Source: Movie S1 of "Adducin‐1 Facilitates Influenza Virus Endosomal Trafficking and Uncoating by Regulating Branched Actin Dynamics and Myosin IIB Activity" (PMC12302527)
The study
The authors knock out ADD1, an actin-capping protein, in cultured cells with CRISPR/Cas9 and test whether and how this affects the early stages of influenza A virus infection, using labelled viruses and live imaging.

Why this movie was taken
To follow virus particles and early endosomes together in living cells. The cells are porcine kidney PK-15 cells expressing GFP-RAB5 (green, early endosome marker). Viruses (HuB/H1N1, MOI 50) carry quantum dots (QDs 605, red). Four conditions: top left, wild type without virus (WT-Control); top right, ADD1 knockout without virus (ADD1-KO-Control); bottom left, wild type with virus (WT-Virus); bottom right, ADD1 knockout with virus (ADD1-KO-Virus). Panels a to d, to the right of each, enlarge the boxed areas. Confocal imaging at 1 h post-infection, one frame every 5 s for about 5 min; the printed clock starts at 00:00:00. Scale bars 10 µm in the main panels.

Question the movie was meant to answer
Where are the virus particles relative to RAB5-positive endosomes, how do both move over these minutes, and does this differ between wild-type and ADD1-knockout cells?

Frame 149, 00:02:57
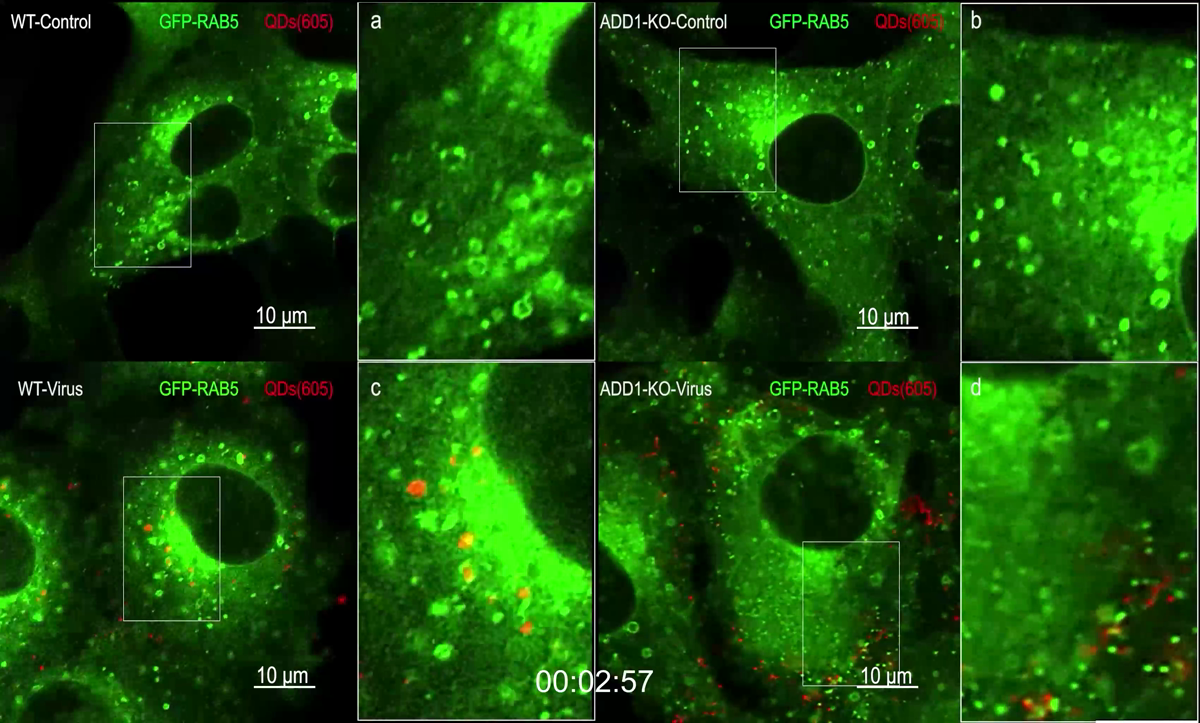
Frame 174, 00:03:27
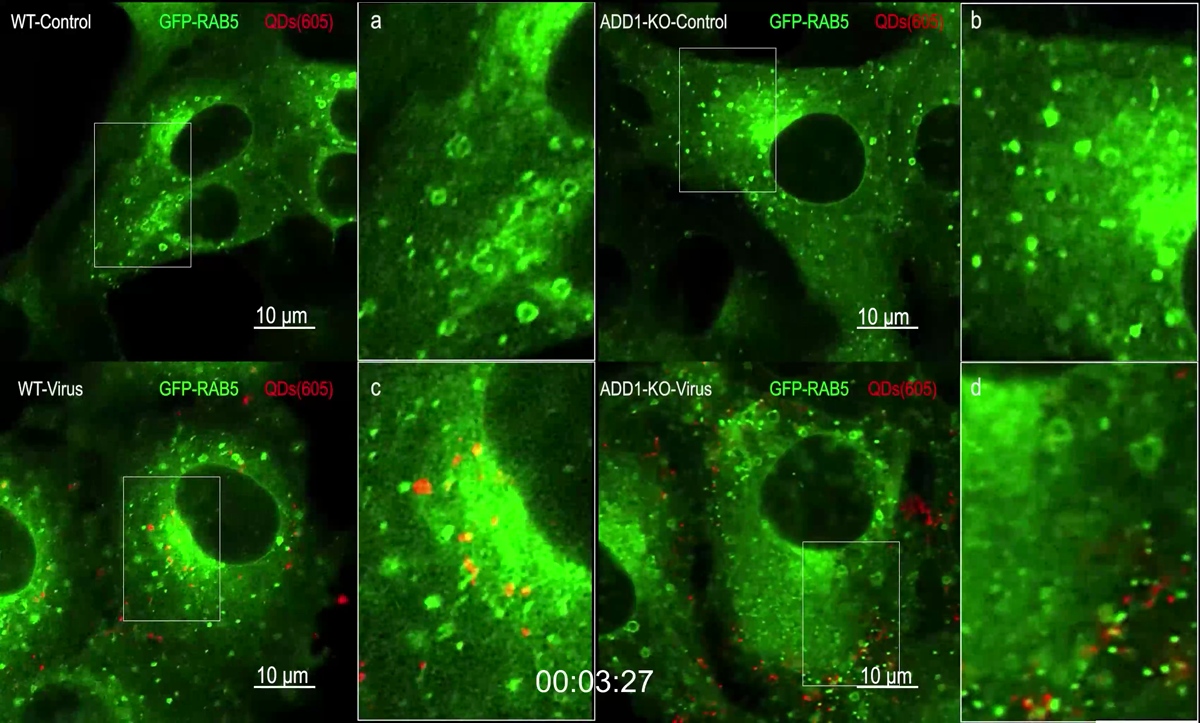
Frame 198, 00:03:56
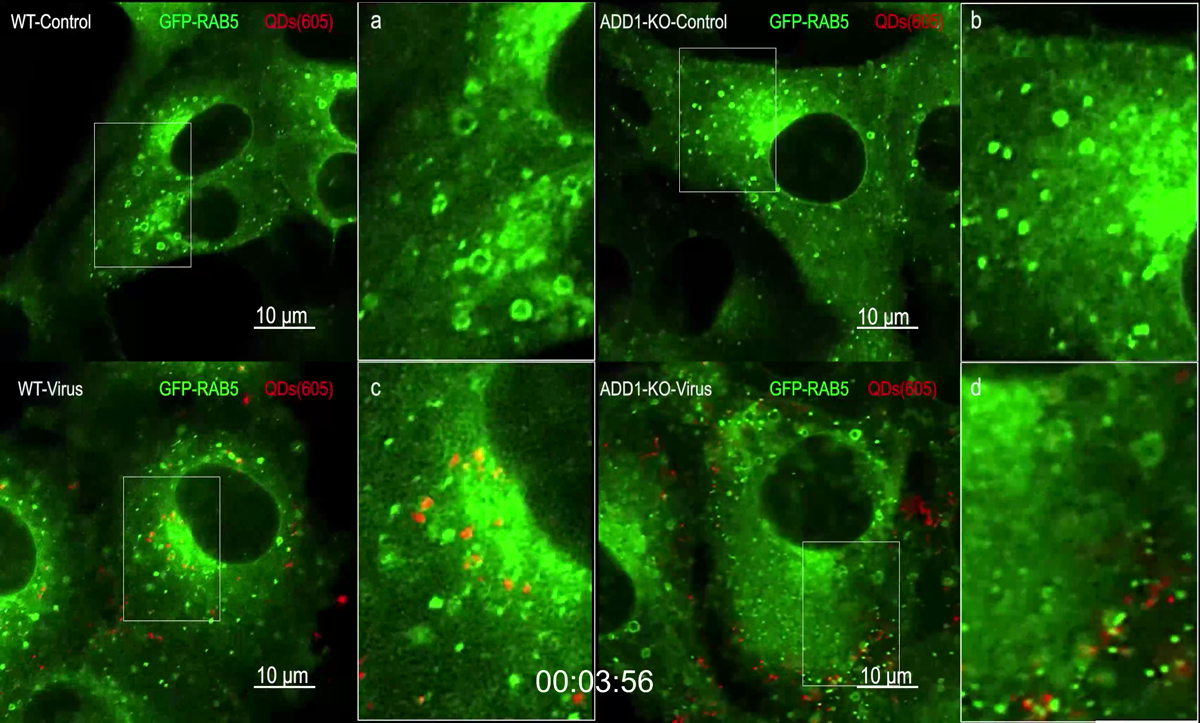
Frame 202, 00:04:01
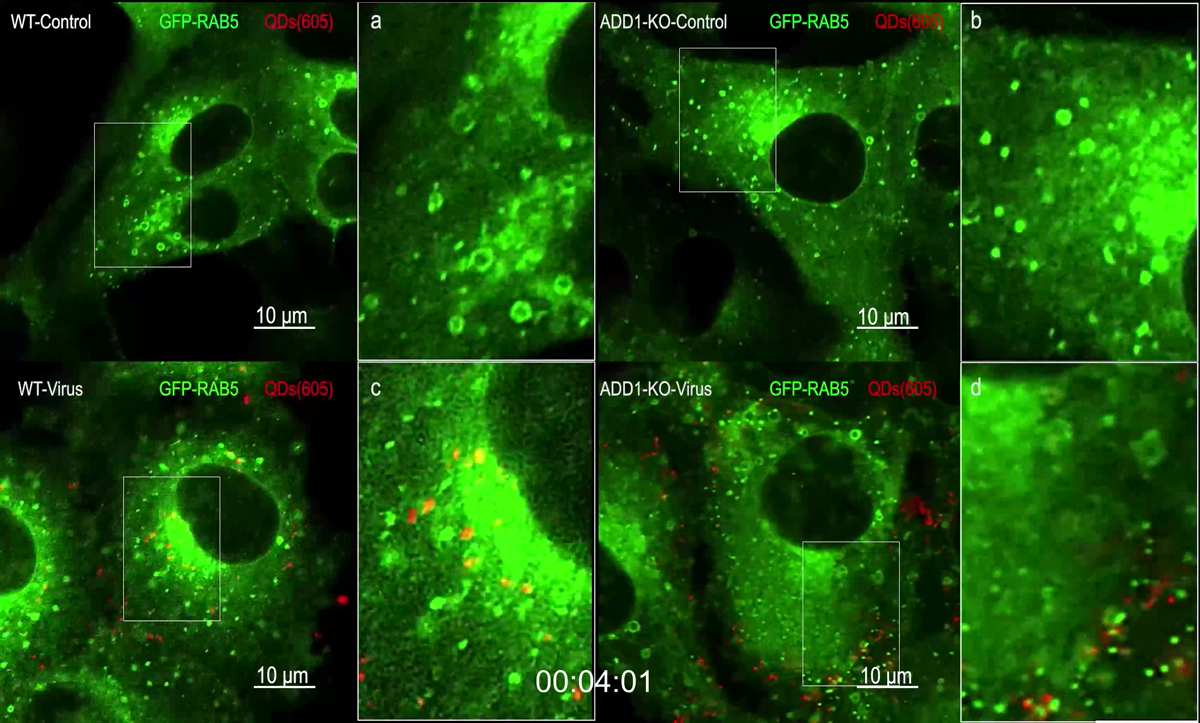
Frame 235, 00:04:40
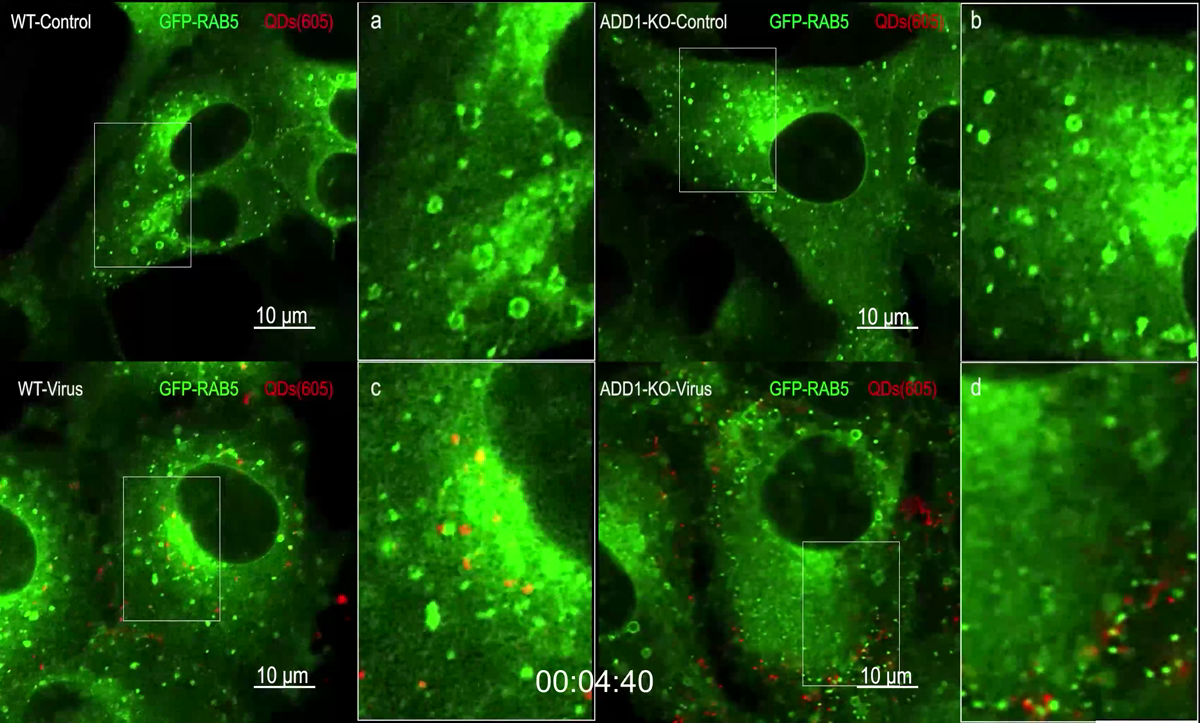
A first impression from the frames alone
A long-parked, RAB5-poor virus cluster starts to move and resolves into two spots soon after a RAB5 punctum settles beside it. Seen: for about 3.5 min the brightest QD body stays put and compact with little RAB5 overlap. A RAB5 endosome touching it near 2:31-2:33 moves off with no effect. From about 3:13 another small RAB5 punctum lies at its outer side and remains nearby. From about 3:37 the cluster elongates, shifts and becomes two spots. Inference: contact with an early endosome may supply tethers or motors that mobilise or remodel a compartment lacking RAB5, such as a late endosome, a macropinosome or a surface-connected pit. It could also be coincidence, or two carriers rotating into view. A contact that precedes cargo breakup would be a novel sorting step, but this is one event.

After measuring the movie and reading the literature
A parked virus clump moves, then splits
In one infected normal cell a large clump of labelled virus that had barely moved for three and a half minutes drifts off and comes apart into two spots; an early endosome came close just before, but this single case does not show that it mattered, and another clump split with none close by.

Tests that could not be run come first: depth imaging, a RAB7 or membrane marker, RAB5 or motor inhibition, and a breakup rate with and without contact over many cells. This is one cluster in one wild-type cell, so cause and mechanism are untested.

The event itself is real. An hour after infection, a virus-labelled body about 1.2 µm wide, far larger than one virion (established knowledge), stays within 0.8 µm for about 3.5 minutes, with less green inside than around it. At 220 s it lengthens and moves; two spots are lasting from 245 s. The panel does not drift, and the unzoomed panel shows the split too.

The RAB5 punctum did not simply arrive at 3:13. Puncta are near from about 2:20, one touching at 2:30-2:35. The gap closes to 1-2 pixels only at 3:30-3:35, 5-10 s before movement, and the punctum is then left behind. It does not tow the virus.

Does contact matter? The evidence leans against it but is thin. A punctum within 6 pixels was as common as at random places (22 of 43 exposures against 54%); at 8-10 pixels the body was nearer than random. Of 3 earlier detected close episodes none led to breakup, though only one is clear by eye. Of 2 wild-type splits confirmed by eye, 1 had no RAB5 within about 1 µm. One comparator separation next to RAB5 is ambiguous.

A measurement against a pure bystander reading is the green itself. As the body lengthens, green over it rises above its surroundings, mainly on the inner lobe (144 against 91 at 235 s), while the outer spot remains RAB5-poor (87 against 116 at 245 s). That fits two different compartments coming apart, but also RAB5 gain on one part, or overlying RAB5 pool. It is on the side away from the outer punctum.

My best reading, about 65%, is a composite body that began to move and came apart. At 245 s the spots hold 39k of the earlier 45k red, but red then falls to 25k by 255 s, so depth or signal loss matters. Red finally lies on another, bright RAB5 endosome, consistent with the entry route the paper describes.

The figures and passages opened do not report it. RAB5 kiss-and-run and fission of virus-carrying endosomes are known ideas; only this instance is added.

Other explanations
1. RAB5 contact triggers movement or fission: about 10%. For: gap 1-2 px at 210-215 s, movement at 220 s; green over the body then exceeds its ring. Against: the gain is on the inner lobe, away from the outer punctum; the punctum is not towed; an earlier clear touch had no effect; a contact-free split exists. No rate, so not refuted.
2. Fission of one virus-loaded compartment (late endosome or macropinosome) by other machinery, unrelated to the punctum: about 20%. A similarly large QD body sits in a RAB7 ring in S2, but RAB7 is not marked here. The needed test, fast z-stacks with a membrane marker, cannot be run.
3. Two carriers stacked in depth that drift apart: included in the composite reading; falling red shows depth loss or signal loss is possible.
4. Display, drift or panel artefact: about 2%; small drift, neighbouring red body nearly still, both panels agree.
5. QD-crosslinked or surface aggregate: about 3%; multivalent streptavidin QDs on biotinylated virus, untested; later inward movement disfavours a surface aggregate.

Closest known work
PMC9359993 (passages opened), nearest: RAB5-positive vesicles kiss-and-run on sorting endosomes with cargo flow. Same: transient RAB5 contact with another compartment. Differs: no virus, and no breakup of the contacted compartment in the passages read. PMC8041880 (passages opened): model in which virus-carrying endosomes fuse and fission; no imaging of contact. PMC4065388 (passages opened): retrovirus-carrying vesicles merge with RAB5 endosomes or slowly gain RAB5; similar to the rise in green and the final RAB5 overlap. PMC9274145, PMC5412567 (abstracts only): ER contacts and endosome fission. PMC9845747 (abstract only): stop-and-go endosome motion with fusion and fission. Skjeldal 2012, early endosome fusion inducing motor-driven tubules and fission: seen only as a reference title in PMC8106955 (passages opened), not found in search. Left as new: only this instance, a virus clump resolving into a RAB5-poor and a greener spot.

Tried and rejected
Drift as cause: rejected. Contact null: the 2 px figure (6 of 43, 14%, against 40%) is biased, because random outlines may lie on puncta while the red body cannot, so I no longer claim contacts are rarer than chance. Split census: noisy. Of 6 detections viewed, 1 is a real wild-type split; 4 fall on drawn box lines or show no red split; 1 is a static knockout streak. My first draft blamed wrong crops; that was an error, the detections were false. Of the 5 wild-type zoom events, 3 lie on the printed clock (by coordinates), 1 in the RAB5 pool was not viewed, 1 is the target. Wild-type versus knockout counts are not used. Comparator body: gap 1-1.4 px at 95-115 s without a detected split then, but at 130 s, gap 1 px, it separated into 62 and 249 px after its area jumped from 194 to 322, perhaps a neighbour merging and leaving; it is ambiguous and could favour a contact effect. From 215 s it stayed 4-11 px away without splitting. My first draft said most daughter measurements lacked RAB5 gain; wrong: 9 of 15 after 245 s exceed their ring, many near or on the RAB5 pool or endosome.

